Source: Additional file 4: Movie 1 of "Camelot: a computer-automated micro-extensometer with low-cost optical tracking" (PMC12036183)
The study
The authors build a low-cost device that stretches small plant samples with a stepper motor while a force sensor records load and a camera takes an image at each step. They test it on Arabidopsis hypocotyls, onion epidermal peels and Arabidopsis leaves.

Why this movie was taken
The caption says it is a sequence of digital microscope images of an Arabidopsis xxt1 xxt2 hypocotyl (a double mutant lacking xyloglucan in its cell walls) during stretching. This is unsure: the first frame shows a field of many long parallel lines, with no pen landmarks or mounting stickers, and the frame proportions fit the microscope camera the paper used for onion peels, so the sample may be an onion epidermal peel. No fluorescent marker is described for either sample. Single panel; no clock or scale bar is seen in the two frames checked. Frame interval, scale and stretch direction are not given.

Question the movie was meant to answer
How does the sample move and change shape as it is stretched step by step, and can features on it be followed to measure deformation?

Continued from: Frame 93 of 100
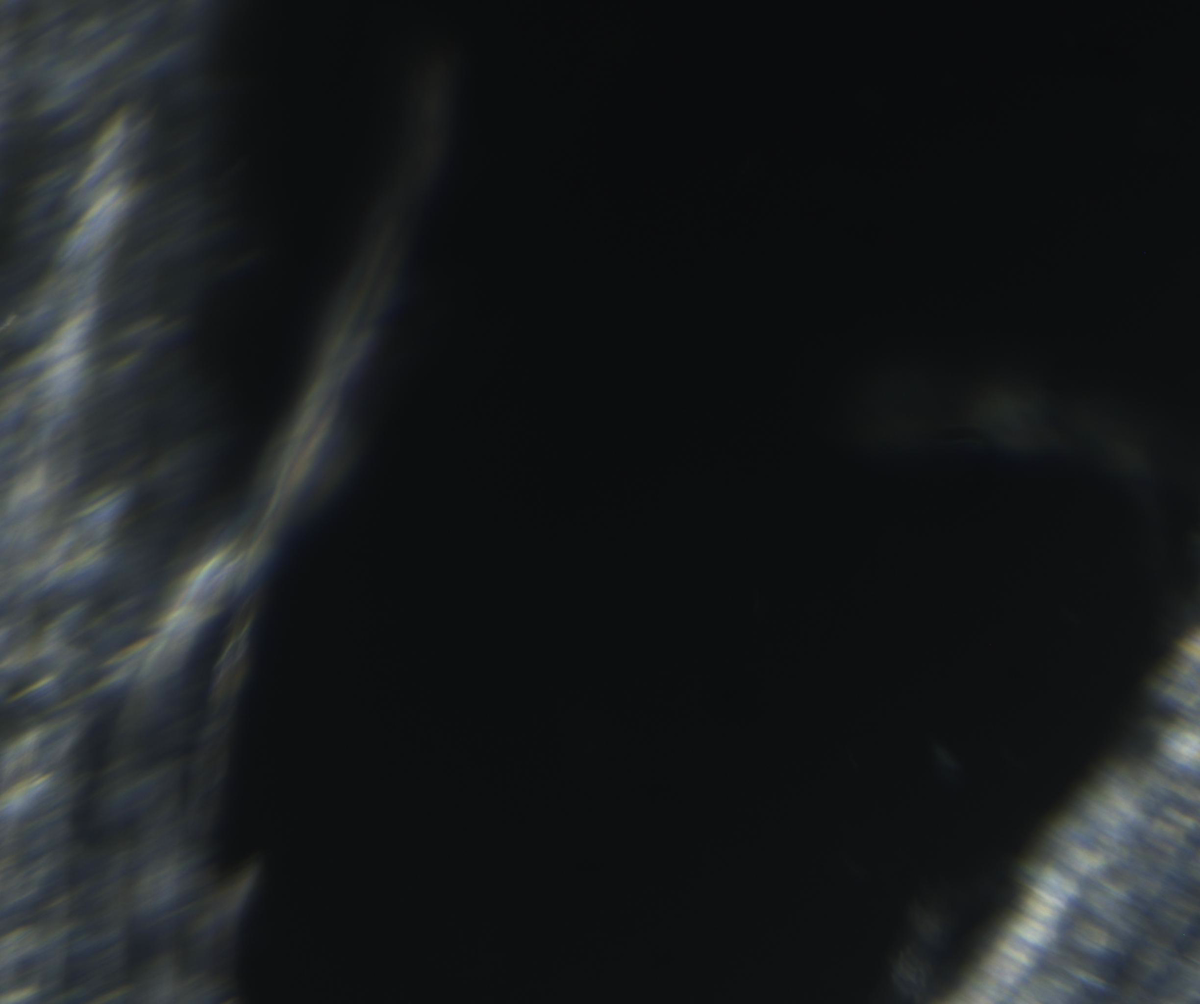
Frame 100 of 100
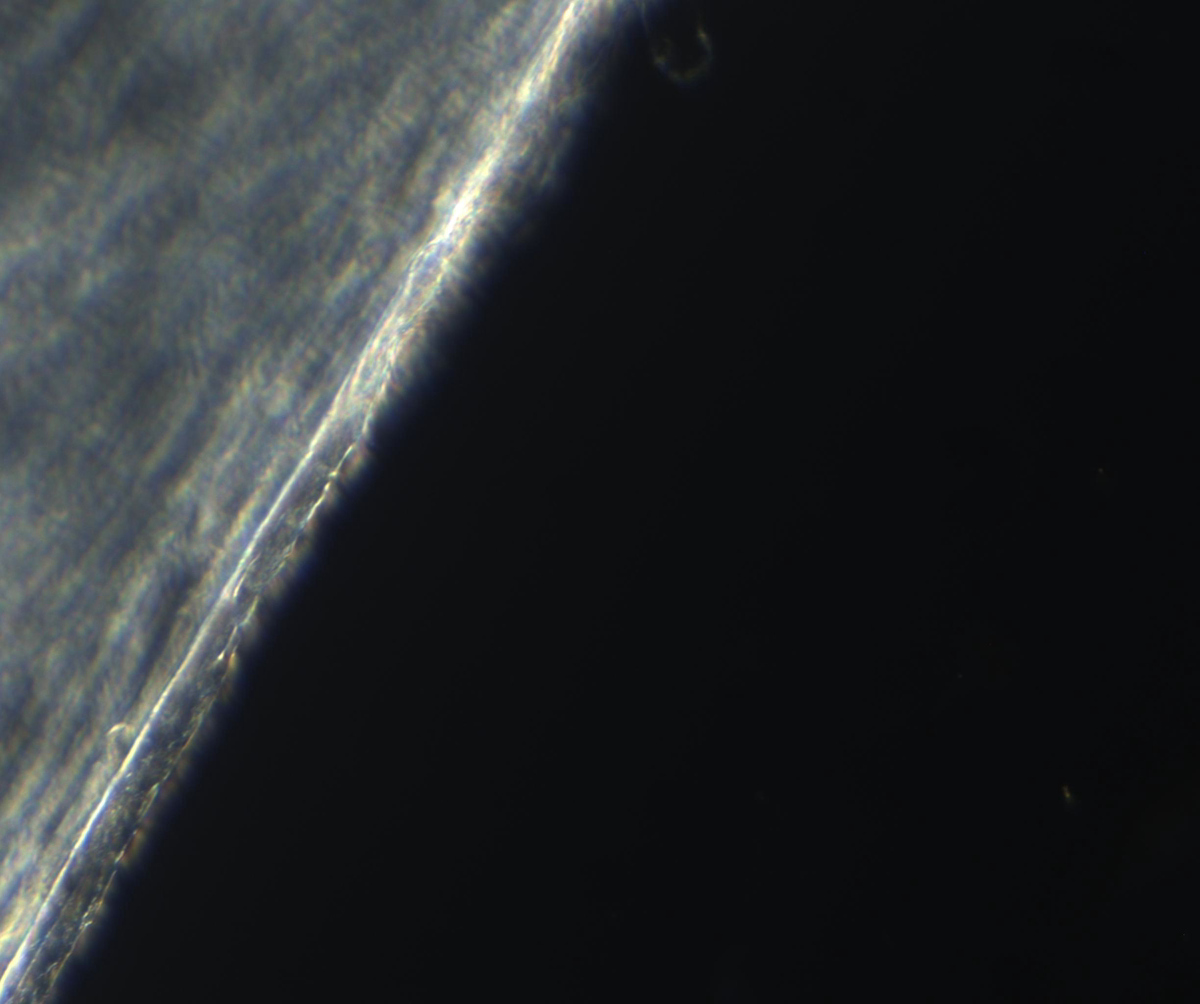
The epidermis has stopped working as a loaded specimen: by frame 94 both sheets have almost left the view, with only slivers and a corner remaining, and from frame 95 a single sheet with a free edge enters. It is probably the trailing sheet, swung or repositioned, but the jump is too abrupt to follow its landmarks and the peeled slivers are gone, so this may be another stretch of the margin.

The sheet then shifts by about a third of a cell width per frame, mostly along its own edge and only slightly away from the gap, with a larger step at the end. All parts of it in view move alike. Slow viscoelastic recovery of the sideways stretch should instead draw the edge back across the files, unevenly, so settling, drift or grip motion is more likely. Wall near the edge gradually sharpens while the interior stays blurred, suggesting a tilted or curling sheet, though refocusing is possible.

The edge runs parallel to the faint files. A straight bright ridge, probably a side wall, borders a narrow strip with a ragged outer rim. If that strip is leftover cell face, it supports splitting beside a side wall more than clean separation at a junction; a rolled edge could look similar. Strain can no longer be measured here.

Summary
A sheet of long epidermal cells, probably an onion peel rather than a hypocotyl, is pulled mainly across its cell files. Cellulose-rich walls, rather than turgor, should carry this load. No clock is visible, so times are frame numbers. The sheet travels mostly as one piece, but it widens from the first frames, by about 8% in total to frame 61, while contracting along the files by about a quarter to a third as much. The widening is even at first, about 0.1% per frame. From the mid-30s it quickens and gathers toward one end of the files, reaching nearly three times the value at the other end by frames 53-61. The leading side moves steadily while the trailing side lags more and more. Joined files and lasting folds argue against general cell separation or complete flattening.

From about frame 66 a dark notch opens at that same end, and by 70 it is probably a tear. By 75 the neighbouring trailing tissue carries less load while joined cells ahead of the tip widen faster; by 79 the trailing side recoils. The crack then runs along the files in bursts (80-88) and leaves the view by 89, as the wall gives back stored elastic stretch. Both sheets have almost left by frame 94. From 95 a single free edge enters and shifts bodily, beyond reliable matching to earlier landmarks.

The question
This movie answers the question well up to the tear. End walls, torn fragments and side walls can be followed between sharp frames, closely enough to resolve strains of a few tenths of a percent, and many remain recognisable to 79. They show large shared travel, accelerating widening, contraction along the files and slight rotation. Frames 66-93 clearly show a local tear, with the two sides moving apart.

Deformation could therefore be measured from many natural landmarks, but a single row would miss the unevenness along the files. Focus changes (9-15), motion smear (21, 27, 40, 49, 56, 65), repeated frames (8-9, 10-11, 73-74) and out-of-plane tilt limit precision. After tearing starts, the distance across the notch no longer measures wall strain. Without scale, force or step size, neither stiffness nor calibrated extension follows. In other tests, onion strips pulled across their cells broke at about 49% strain on average [PMC9145195]; the strain here before frame 1 is unknown, so the two can't be compared.

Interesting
1. The crack mostly follows the cell files but seems to split a cell face at frames 84-85, leaving neighbouring side walls on opposite margins. The cell face may sometimes be weaker than the junction. Confidence is moderate. Wall and pectin staining with confocal imaging of crack edges could test it, as could pectinase treatment or pulling along the files.

2. Strain gathers toward the end where the notch later opens, about thirty frames before it is obvious. The extra widening is slight by frames 33-39, nearly twofold by 44-48 and about threefold by 57-61. Confidence that it happens is high. It could be local weakening, or a tear already growing out of view. Wide-field strain maps with synchronised force would separate these.

3. Torn wall recoils, and newly cut files narrow by roughly 5-8% (79-88), similar to the widening gained earlier, suggesting much of their deformation was elastic. Confidence is moderate for recoil, low for the amount. Cyclic loading below failure, with three-dimensional imaging to exclude curling, would separate elastic, delayed and permanent strain.

